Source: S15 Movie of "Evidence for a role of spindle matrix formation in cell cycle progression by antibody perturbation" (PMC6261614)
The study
The authors film living syncytial Drosophila embryos, in which many nuclei divide in a shared cytoplasm, and ask how fluorescently tagged cell cycle proteins relate to the spindle matrix, a membrane-less protein assembly around the mitotic spindle. Other movies use colchicine or an injected antibody; this embryo received neither.

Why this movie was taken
It follows the kinase Greatwall in an otherwise unperturbed embryo. Green is Greatwall-GFP (UASp-Gwl-GFP line). Red is injected 70 kDa Dextran-TRITC, a tracer too large to pass freely through an intact nuclear envelope, so it reports when the nuclear interior becomes accessible to large molecules. Three panels show the same field: merge (left), green alone (middle), red alone (right). Confocal time-lapse, 63x objective; the printed clock (h:min:s) runs from 0 to 21 min 20 s, about 5 s per distinct frame (estimated from the frame count). No scale bar is visible.

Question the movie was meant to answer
Where is Greatwall as nuclei go through the division cycle, and how does the timing of any change compare with that of the dextran signal?

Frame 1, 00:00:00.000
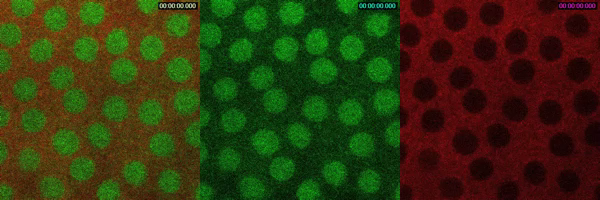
This syncytial embryo keeps its nuclei in one shared cytoplasm, where they cycle rapidly and almost synchronously between S phase and mitosis without dividing walls between them. Mitotic entry depends on Cdk1-cyclin B outpacing the phosphatase PP2A-B55. Greatwall tips that balance: once activated by Cdk1, it phosphorylates Endosulfine, which then inhibits PP2A-B55. Because that phosphatase acts largely in the cytoplasm, the kinase's location matters, and in cultured fly and human cells Greatwall leaves the nucleus around mitotic entry, before the envelope breaks down. The 70 kDa dextran lets this embryo test the order: if Greatwall-GFP redistributes before dextran enters, regulated transport is likely; if both move together, loss of the barrier could explain it.

At the start, the nuclei are in interphase or perhaps very early prophase, with their envelopes closed to large molecules. Each round nucleus excludes dextran, while Greatwall-GFP fills the same volume well above its cytoplasmic level, so the kinase is being imported or retained there. Its signal is fairly even, with no obvious rim, spindle or chromosome pattern, though chromatin is unlabelled, so the exact stage is uncertain. All nuclei look alike, as expected from a shared cell cycle state; the few fainter ones probably lie slightly out of focus.

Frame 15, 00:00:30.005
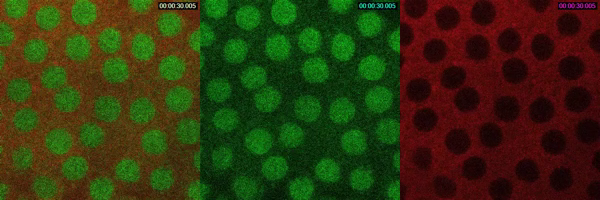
The nuclei stay in the same state over these 30 seconds, with closed envelopes and Greatwall concentrated inside. Dextran is still excluded from every nucleus, and Greatwall-GFP keeps its even nuclear fill, with no steady fall in the nuclei or matching rise in the cytoplasm. Whatever triggers redistribution has therefore not yet acted at a level visible here. The steadiness fits import and retention outweighing any export, although a constant level cannot show how fast individual molecules cross the pores.

The nuclei shift together while roughly keeping their spacing, so this is probably bulk movement of the cortical cytoplasm or of the whole embryo rather than nuclei moving individually. This interval gives a useful baseline: both reporters hold steady before mitotic entry, so a later loss of nuclear Greatwall can be timed against dextran entry.

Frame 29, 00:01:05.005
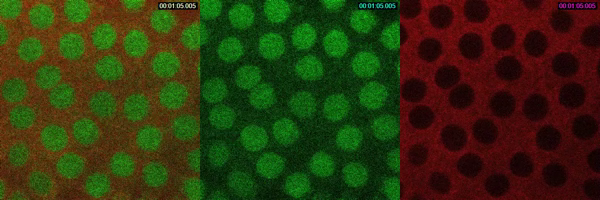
The nuclei remain in the pre-mitotic state for another 35 seconds: Greatwall is still concentrated inside most of them at about twice its cytoplasmic level, and their envelopes still keep out the 70 kDa dextran. Greatwall-GFP stays evenly spread through each nucleus with no general loss to the cytoplasm, and the dextran-free areas keep sharp edges that match the Greatwall-filled ones. The switch that relocates Greatwall has therefore not visibly acted across the field, although some kinase could already be active, since this tag reports location and not activity.

Most nuclei are swelling, as importing interphase nuclei do: their cross-section is already about a tenth larger than at the start, and a focus shift would have to affect almost all of them alike to explain it. They continue to drift together with their spacing largely kept. Two already dim nuclei at the lower left are the exception. They have lost roughly a tenth of their Greatwall since the start while their dextran exclusion holds or deepens. Leaving focus should weaken both signals, so these two may really be losing the kinase, though the change is still small.

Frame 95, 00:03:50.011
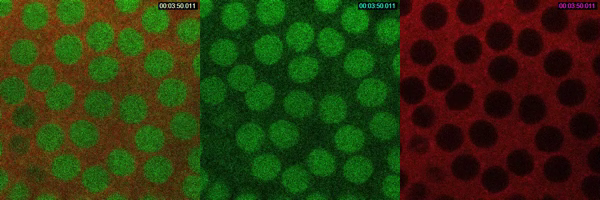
Most nuclei remain pre-mitotic, but three neighbouring ones break step and lose Greatwall while their envelopes still exclude dextran. The two lower nuclei, already dim, fade first; the one above follows from about 1:30 to 2 min, its GFP falling from nearly twice to about 1.2 times the cytoplasmic level while its interior stays as dextran-free as before. Greatwall can therefore leave a nucleus, or stop being retained, without the barrier opening to 70 kDa molecules.

The cause is uncertain. Regulated early export is possible, but Greatwall-rich nuclei lie nearby, and the dextran-free areas of the three also shrink, with blurring in the two lower ones. Probably these are failing nuclei, perhaps beginning to sink from the cortex as damaged nuclei do in other syncytial embryos (PMC3154958), so I would not take them as mitotic entry.

The other nuclei have now grown by about a third in cross-section since the start, as expected from continued import in interphase, and keep Greatwall inside at about twice the cytoplasmic level.

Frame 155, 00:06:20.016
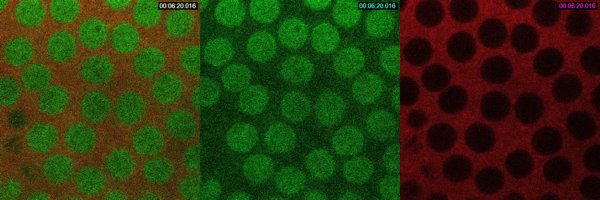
Greatwall begins to leave the nuclei across the field while their envelopes stay closed. The nuclear level holds near twice the cytoplasmic one until about 5:00, then slips from about 5:20 and is down to about 1.6 times by 6:20. Nearly every nucleus takes part, but the central and right-hand ones fall furthest, so the change is still easy to overlook beside the bright upper nuclei. Every normal nucleus keeps out dextran as deeply as before with a sharp edge, and swelling has slowed at about one and a half times the starting cross-section, so neither leakage of large molecules, nor loss of focus, nor dilution by growth explains the fall. A slight rise in the cytoplasm fits a slow shift of the kinase outward, probably as export or reduced retention begins to win over import on the way into mitosis.

By the end, Greatwall-GFP looks less even in some nuclei, with small darker patches. Condensing chromosomes that exclude the kinase could produce this, but chromatin is unlabelled and the patches barely exceed the noise.

The three abnormal nuclei do not recover Greatwall. The upper one shrinks while still excluding dextran, and the two below become barely detectable. Shrinking while their neighbours grow strengthens the view that they are failing or sinking from the cortex rather than entering mitosis early.

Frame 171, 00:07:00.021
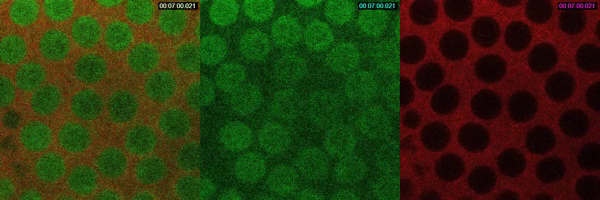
Greatwall is now leaving the nuclei on a large scale while their envelopes still exclude the 70 kDa dextran. The central and lower-right nuclei go first and together, halfway through their loss by about 6:45. By 7:00 the central ones hold Greatwall-GFP only about a tenth above the surrounding cytoplasm, which brightens. This points to relocation rather than destruction or bleaching. The dextran-free areas stay dark and sharp-edged, so focus cannot explain the loss, and the slow decline seen before 6:20 has become an abrupt exit.

Many upper and left-hand nuclei still retain Greatwall, although they too are weaker than before. That staggering resembles the mitotic waves known in these embryos (PMC3813724), probably reflecting local differences in Cdk1 activation. In fly cells Polo, and in mouse cells Cdk1, is proposed to phosphorylate Greatwall near its nuclear import signals and shift it to the cytoplasm (PMC9465306), so altered import or retention is likely here. A slight pore opening remains possible, because 70 kDa dextran is bulky for its mass, but gross envelope rupture is not the cause.

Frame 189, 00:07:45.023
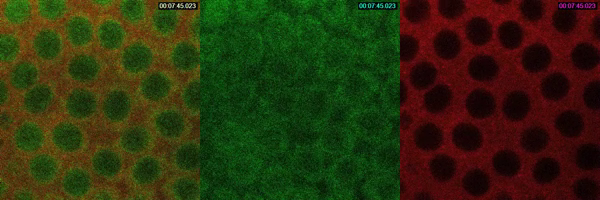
Greatwall's exit now spreads through almost the whole field while the envelopes still hold back 70 kDa dextran. The upper and left-hand nuclei follow the centre and lower right, and by 7:45 only a few along the upper and left edges remain faintly above cytoplasm. Nuclei therefore keep their local order but pass the halfway point within about a minute of one another, as expected if a mitotic signal spreads through shared cytoplasm.

Central, lower and right-hand nuclei go further, falling to about three-quarters of the cytoplasmic level with faint Greatwall-rich rims. Simple equalisation through leaky pores would not readily give this, so active export or perinuclear binding is likely, perhaps among the membranes that surround fly spindles.

The dextran-free areas look slightly smaller and softer-edged at the end, but their interiors stay as dark as before, so a small focus shift is more likely than general barrier loss. One lower-right nucleus is different: dextran is rising slightly inside it, after its Greatwall left, so its barrier may be starting to weaken. The upper abnormal nucleus nearly disappears, consistent with sinking or collapse.

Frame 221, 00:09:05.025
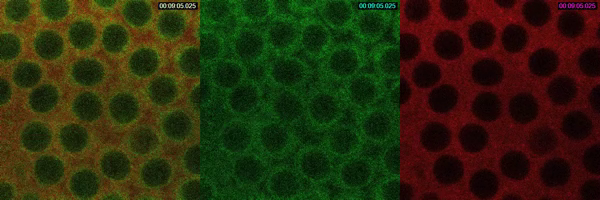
Greatwall has now switched from enriched in the nuclei to depleted there throughout the field, with the envelopes still closed to 70 kDa dextran. The upper nuclei, last to respond, pass through equality with the cytoplasm by about 8:25, and by 9:05 nuclear Greatwall is typically below two-thirds of the cytoplasmic level. Perinuclear Greatwall halos then sharpen around nearly every nucleus. Passive mixing would stop at equality, so nuclear depletion favours active export with reduced import, perhaps aided by cytoplasmic binding. Dextran forms no matching halo, so the kinase probably associates with something around the nucleus, possibly membranes, rather than simply filling available cytoplasm. There it would be well placed to restrain PP2A-B55 through Endosulfine, although activity is not reported here.

Most dextran-free areas remain round, dark and sharp-edged. The lower-right nucleus is an exception: dextran keeps rising slowly inside it and its edge blurs. Its Greatwall stays about as depleted as in its neighbours, and sinking out of focus should have made that depletion shallower too, so it is probably leaking individually. General barrier opening has therefore not begun over a minute after Greatwall's main exit.

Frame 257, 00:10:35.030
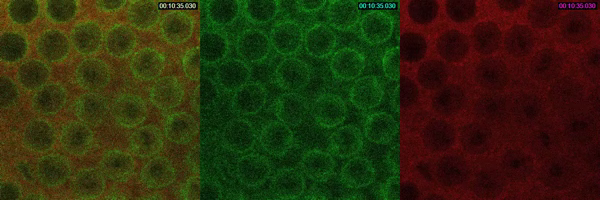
The nuclear envelopes now open to 70 kDa dextran, about three minutes after Greatwall left the same nuclei, counted from half-loss to half-entry. Dextran enters gradually, beginning around 9:15 to 9:20 at the lower right and reaching the centre and then the upper and left nuclei by about 10:00; by 10:35 only a few upper-left nuclei still exclude it strongly. Each nucleus takes about one to one and a half minutes to fill, which fits progressive pore opening better than a sudden tear. This order broadly repeats Greatwall's exit, so a spreading mitotic signal probably drives both steps at successive thresholds.

Greatwall rims persist and become finer as dextran fills the interiors, and some GFP returns inside. The nuclear boundary therefore does not vanish, fitting the semi-closed mitosis known in fly embryos, where pores disassemble while membranes remain. Small central cores still lack both reporters, probably because condensed chromosomes exclude them.

The lower-right nucleus that leaked early now shows the same rim and core as its neighbours, so it was probably an early opener that continues through mitosis. At the lower left, a small irregular dextran-poor mass appears where the lowest failing nucleus had faded, beside the same neighbour, so that nucleus had probably collapsed without yet leaving the cortex.

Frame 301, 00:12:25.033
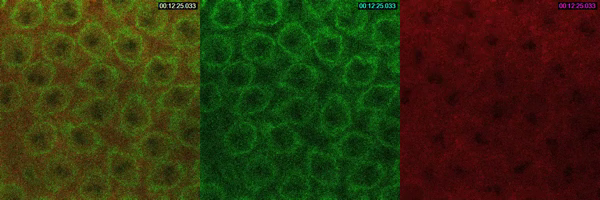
The nuclei finish opening and move into prometaphase, probably approaching metaphase as spindles assemble within the remaining envelopes. The last upper-left nuclei admit 70 kDa dextran by about 11:30, so the whole field crosses this step within roughly two minutes. Dextran then fills each nucleus except for a small, increasingly compact core that also excludes Greatwall-GFP, most likely condensed chromosomes being gathered together.

Greatwall outlines persist even though dextran now passes freely, supporting association with membranes or other structures around the spindle rather than a closed barrier holding the kinase out. From about 11:30, many outlines change from round to angular or lemon-shaped, and some are indented. Growing spindles and their centrosomes probably deform a still-flexible envelope, although microtubules are unlabelled.

Between rim and core, Greatwall now matches or slightly exceeds the patches of cytoplasm between nuclei, while dextran does no more than approach their level. Some kinase has therefore returned to the spindle region. Weak retention there, perhaps by the spindle matrix, is possible but not established, because blur from the bright rim could add to the signal inside.

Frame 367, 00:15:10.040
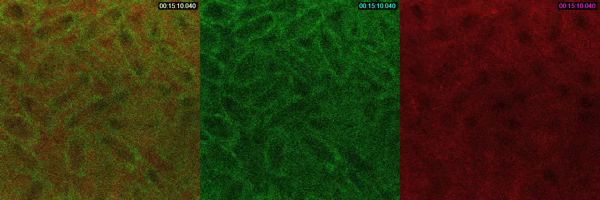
The nuclei pass from metaphase into anaphase, and separated chromosome sets probably reach opposite spindle ends by 15:10. Until about 13:20 most keep a compact core that excludes both reporters, some of them bar-like, as expected of aligned chromosomes. Central and lower-right outlines then stretch into long ovals, and the upper and left ones mostly follow between 14:15 and 15:10. Their single cores give way to smaller dark spots, several lying at opposite ends of an elongated outline. Anaphase thus roughly repeats the order of Greatwall exit and dextran entry, fitting a wave of cyclin B destruction and separase activation, though neither is labelled.

Greatwall outlines lengthen with the spindles, so their associated membranes probably remodel rather than vanish at anaphase onset. They then fade, earliest in the centre and right, leaving Greatwall more even across the cytoplasm. Release from membranes or membrane dispersal could explain this, with focus possibly contributing. Greatwall has not visibly re-entered daughter nuclei; the dark spots still lack it.

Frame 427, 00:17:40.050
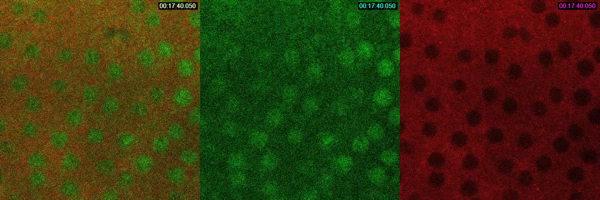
The embryo leaves mitosis: daughter nuclei rebuild their barriers, then import Greatwall. Greatwall outlines disappear first at the centre and right, linger at the upper left to about 15:50, and both reporters are nearly even by about 16:00, perhaps partly because few daughters lie in focus. From about 16:25, small dextran-poor spots appear at the right and lower left, then spread and enlarge into sharp, round nuclei. The earliest spots could be compact chromatin, but their growth while still excluding dextran indicates resealed, expanding envelopes.

Greatwall lags behind by about half a minute in a typical nucleus, and by up to a minute in some. At 16:50 many dextran-dark nuclei show no enrichment; it rises above cytoplasm around 17:15 and is clear in most by 17:40, strongest on the right and weakest at the upper left. Accumulation against this gradient implies renewed import or retention, probably as Cdk1 activity falls and PP2A-B55 recovers, allowing dephosphorylation and pore reassembly.

An adjacent pair near the top excludes dextran without Greatwall, so sealing alone does not concentrate the kinase; these may be delayed or abnormal daughters.

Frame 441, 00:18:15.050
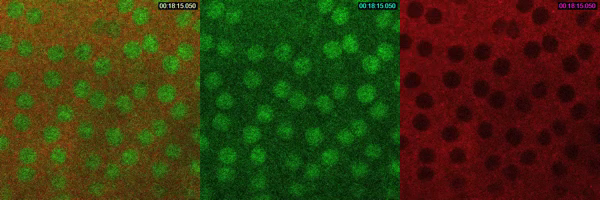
The daughter nuclei now import Greatwall strongly throughout the field, restoring the interphase pattern within about half a minute of its becoming clear in most of them. The upper-left nuclei, barely above cytoplasm at 17:40, are distinct by about 17:55 and well filled by 18:15. The right-hand nuclei remain among the brightest, so late nuclei catch up while the early ones keep their lead. The cytoplasm between nuclei hardly darkens as they brighten. Existing kinase drawn from the large shared pool, including deeper cytoplasm outside this plane, is still the likeliest source at this speed, but the movie does not rule out new synthesis.

Dextran stays excluded as the nuclei enlarge slightly, fitting a sealed envelope expanding through import. Greatwall fills them fairly evenly, without the mitotic rim. Several nuclei along the lower edge weaken in both reporters, more likely by leaving focus than by losing the kinase.

The adjacent pair near the top lags well behind. By 18:15 both members hold only about 15 to 25 per cent more Greatwall than the cytoplasm, while typical neighbours hold nearly 80 per cent more, and their dextran exclusion remains weak. Import there has therefore begun, late or slowly; abnormal daughters and a partly deeper position are both possible.

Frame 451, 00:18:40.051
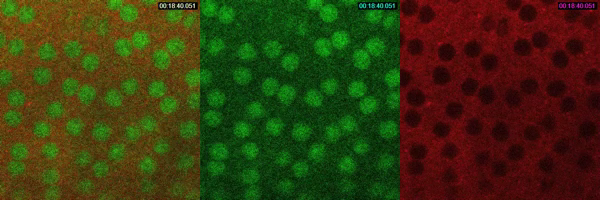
The daughter nuclei keep importing Greatwall, and no plateau is reached yet. Most tracked nuclei gain further in these 25 seconds, by about 7 per cent in a typical nucleus, so that the level inside is now about twice that of the cytoplasm. Left-hand and central nuclei rise along with the lower ones, making the field more uniform, while the bright upper-right nuclei gain least and may be nearer their balance between import and export. Dextran remains sharply excluded, so the rebuilt envelopes are holding, and any nuclear growth is too small to separate from focus.

The nuclei drift together toward the left with their spacing mostly kept, so cortical cytoplasm or the whole embryo is probably moving, as nuclei do collectively after mitosis in other syncytial embryos (PMC3813724).

In the abnormal upper pair, dextran exclusion stays weak, but Greatwall continues to rise: one member is now clearly above cytoplasm and the other faintly so. Their import therefore looks late or weak rather than absent, although partly out-of-focus nuclei would look similar.

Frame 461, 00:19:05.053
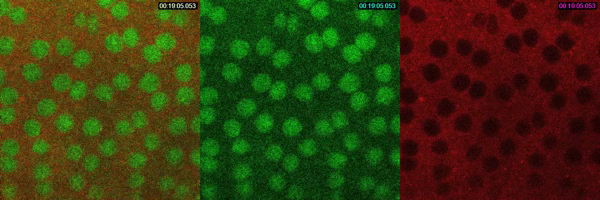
The daughter nuclei hold their interphase state while Greatwall still creeps upward inside them and the envelopes keep dextran out. Most gain a further 7 per cent or so over these 25 seconds, with at most slight swelling, so import still exceeds export. No mitotic rim or new nuclear depletion appears, so the kinase has returned to its starting distribution, at a nuclear level about twice the cytoplasmic one.

The abnormal upper pair catches up in part. Greatwall is now plain in both members by about 18:50 and reaches roughly one and a half times the cytoplasmic level or a little more by 19:05, still below their neighbours. These nuclei can therefore accumulate the kinase, late or weakly. Their dextran exclusion remains shallow, so they may lie partly out of focus, and a small focus change could contribute to the gain.

The nuclei continue drifting left and slightly upward together, still fitting bulk movement of the cortex or embryo.

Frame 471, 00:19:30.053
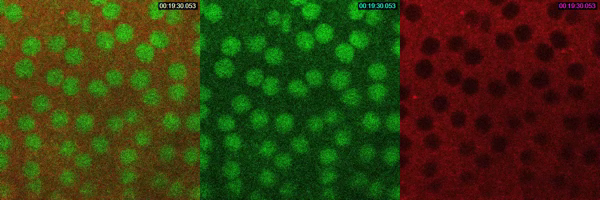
The daughter nuclei stay in interphase, with Greatwall concentrated inside and their envelopes closed to 70 kDa dextran. Greatwall still rises by about 5 per cent in a typical nucleus over these 25 seconds, so import has slowed but has not clearly come into balance with export, and nothing suggests the next mitotic switch has begun.

A few nuclei below and right of centre, and some along the lower edge, look weaker in Greatwall, but their dextran exclusion becomes shallower too. This pairing differs from the earlier mitotic exit, when Greatwall fell while the nuclei stayed dextran-dark, so these nuclei are more likely slipping out of the focal plane than exporting the kinase.

The abnormal upper pair gains a little more Greatwall, which supports real though weak or late accumulation. Its members remain small, with shallow dextran exclusion, so partial defocus could still make import look poorer than it is. The whole field continues its shared drift left and slightly upward.

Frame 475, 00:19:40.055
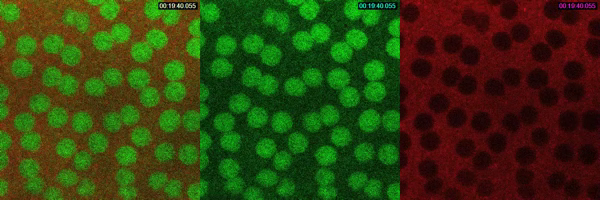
The daughter nuclei remain in interphase, importing and retaining Greatwall behind envelopes closed to 70 kDa dextran, and the abrupt gain here is probably optical rather than a burst of import. Within about five seconds, nuclei across the field look wider, sharper and brighter with Greatwall-GFP while their dextran-free areas darken and widen too; they then change little. Real swelling should be more gradual, so the focal plane has most likely moved closer to the nuclear midplanes.

The nuclei below and right of centre and along the lower edge recover both signals together, supporting the view that they had slipped out of focus, not exported the kinase. Defocus had therefore hidden some of the continuing import and growth in the preceding minute.

The abnormal upper pair also appears larger and rounder, so defocus had exaggerated its smallness. It still holds less Greatwall and excludes dextran less deeply than its neighbours, so weaker import or a deeper position remains possible.

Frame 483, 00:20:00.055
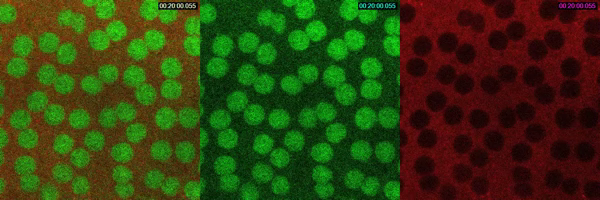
The daughter nuclei hold interphase for another 20 seconds, keeping Greatwall concentrated inside and 70 kDa dextran out, with no change across the field beyond flicker. The gain seen at 19:40 persists without continuing to climb, which fits a single shift in focal plane better than a burst of import. Slow import and swelling may still be under way, but any growth is too small to resolve here. Greatwall stays evenly spread, with no rim or fresh depletion, so the next mitotic exit has not begun.

The abnormal upper pair keeps its Greatwall, and its two members now stand out a little more clearly as separate round, dextran-poor nuclei. They therefore have working envelopes and can retain the kinase, although both signals remain weaker than in their neighbours, either from poorer import or a deeper position. The nuclei still drift together to the left and slightly upward, with their spacing kept, as expected of bulk movement.

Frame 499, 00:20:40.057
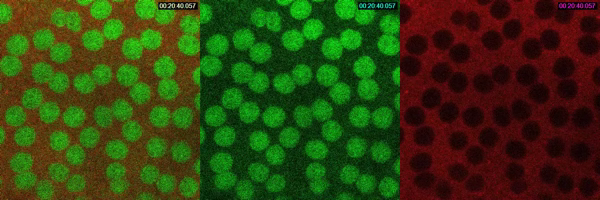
The daughter nuclei stay in interphase for another 40 seconds, with import and retention keeping Greatwall concentrated inside and the envelopes keeping out 70 kDa dextran. Neither reporter shifts across the field beyond flicker, and most nuclei are at most slightly larger, so the steady state seen after the 19:40 focus change is holding. Greatwall shows no perinuclear halo or spreading loss, so the next mitotic exit is not yet visible.

One nucleus near the centre remains dimmer in Greatwall than the neighbour it touches, although it excludes dextran about as well. Focus alone explains that mismatch poorly; it may have imported less kinase, but it does not fade steadily enough to suggest early export.

The abnormal upper pair becomes slightly more distinct, as two small round nuclei that retain Greatwall. Their dextran exclusion is still shallower than that of their neighbours, so weak import and a deeper position both remain possible. The shared leftward drift continues.

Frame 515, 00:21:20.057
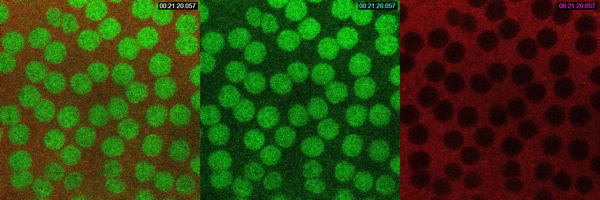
The daughter nuclei end the movie in interphase, still concentrating Greatwall behind envelopes closed to 70 kDa dextran. Most keep an even Greatwall fill with no change beyond flicker and no perinuclear halo, so the next mitotic exit has not visibly begun. A few nuclei along the lower edge dim, but their dextran exclusion also becomes shallower or smaller, so they are probably leaving focus. The central nucleus stays dimmer than its neighbour yet excludes dextran well, fitting a stable difference in Greatwall import or retention. The abnormal upper pair moves slightly apart and persists as two small, weakly filled nuclei.

Across the cycle, a nucleus loses half its excess Greatwall about three minutes before it half-fills with dextran, and regains the kinase typically about half a minute, at most about a minute, after dextran is excluded again. Its nuclear level therefore probably depends on regulated transport and retention, beyond whether the envelope is open to large molecules.

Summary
Greatwall restrains PP2A-B55 through Endosulfine, so its location can shape mitotic entry in the shared cytoplasm. Until about 5:00, interphase nuclei hold Greatwall-GFP at about twice the cytoplasmic level, exclude 70 kDa dextran and swell, reaching one and a half times their starting cross-section by 6:20. Greatwall starts to slip out from about 5:20 and leaves abruptly after 6:20, led by central and lower-right nuclei; most nuclei lose it by 7:45 and are depleted below cytoplasmic level by about 8:25, with perinuclear halos. Dextran enters from about 9:15, except for one early leaky nucleus, takes a minute or more to fill each nucleus, and fills the last by about 11:30. Some Greatwall returns to the spindle region, while its outlines persist around cores that are probably condensed chromosomes. Outlines become angular, then elongate from about 13:20 to 15:10, consistent with spindle growth and anaphase, though neither microtubules nor DNA is labelled. The last outlines fade by about 16:00. Dextran-excluding daughter nuclei appear from about 16:25, and Greatwall accumulates from about 17:15, clearly in most by 17:40, then more slowly to about 19:40, when a focus change adds an abrupt gain. The daughters remain in interphase to 21:20.

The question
The movie answers the timing clearly and the mechanism partly. Greatwall is nuclear in interphase, leaves before the envelope admits 70 kDa dextran, and surrounds nuclei and probable spindles during mitosis. At 7:00 central nuclei have lost most Greatwall yet remain dextran-dark; by 9:05 depletion is general, while dextran enters mainly from 9:15 to 11:30. Nucleus by nucleus, the lead from half-loss to half-entry is about three minutes. This is not how every cell cycle protein behaves: in another movie of the study, Cyclin B-GFP stays nuclear as dextran enters. On exit the order is different: dextran exclusion returns from 16:25 and Greatwall enrichment from 17:15, with a lag of about half a minute in a typical nucleus. Depletion below cytoplasmic level favours regulated export or cytoplasmic binding over leakage, but the movie cannot separate these. Any specific spindle matrix association stays unresolved.

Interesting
1. Greatwall forms perinuclear outlines that outlast dextran entry and elongate before fading. In another movie of the study the ER marker Pdi-GFP draws similar outlines, which also elongate in anaphase, and ER is known to gather around fly embryo spindles (PMC4331435), so ER-derived membranes are the best candidate. There Greatwall might locally restrain PP2A-B55. The outlines are clear; their identity is not shown here. Co-imaging ER and tubulin markers with Greatwall, plus photobleaching, would test binding.

2. Greatwall exit, dextran entry and probable anaphase begin in central or lower-right nuclei, and the upper-left ones follow; nuclear recovery is also late there. A spreading Cdk1 wave could set successive thresholds. I am fairly confident of the order, less of its cause. A Cdk1 activity sensor imaged with Greatwall, plus local Cdk1 inhibition, would test it.

3. Three neighbouring nuclei lose most of their excess Greatwall by 3:50 while still excluding dextran, then shrink or fade; where the lowest had faded, an irregular dextran-poor mass appears as the other nuclei open. They may be damaged nuclei losing import or retention as they collapse, perhaps before removal from the cortex. Early loss is convincing for the upper one; focus complicates the others. Z-stacks with histone and DNA damage markers, plus laser damage to single nuclei, would test this.

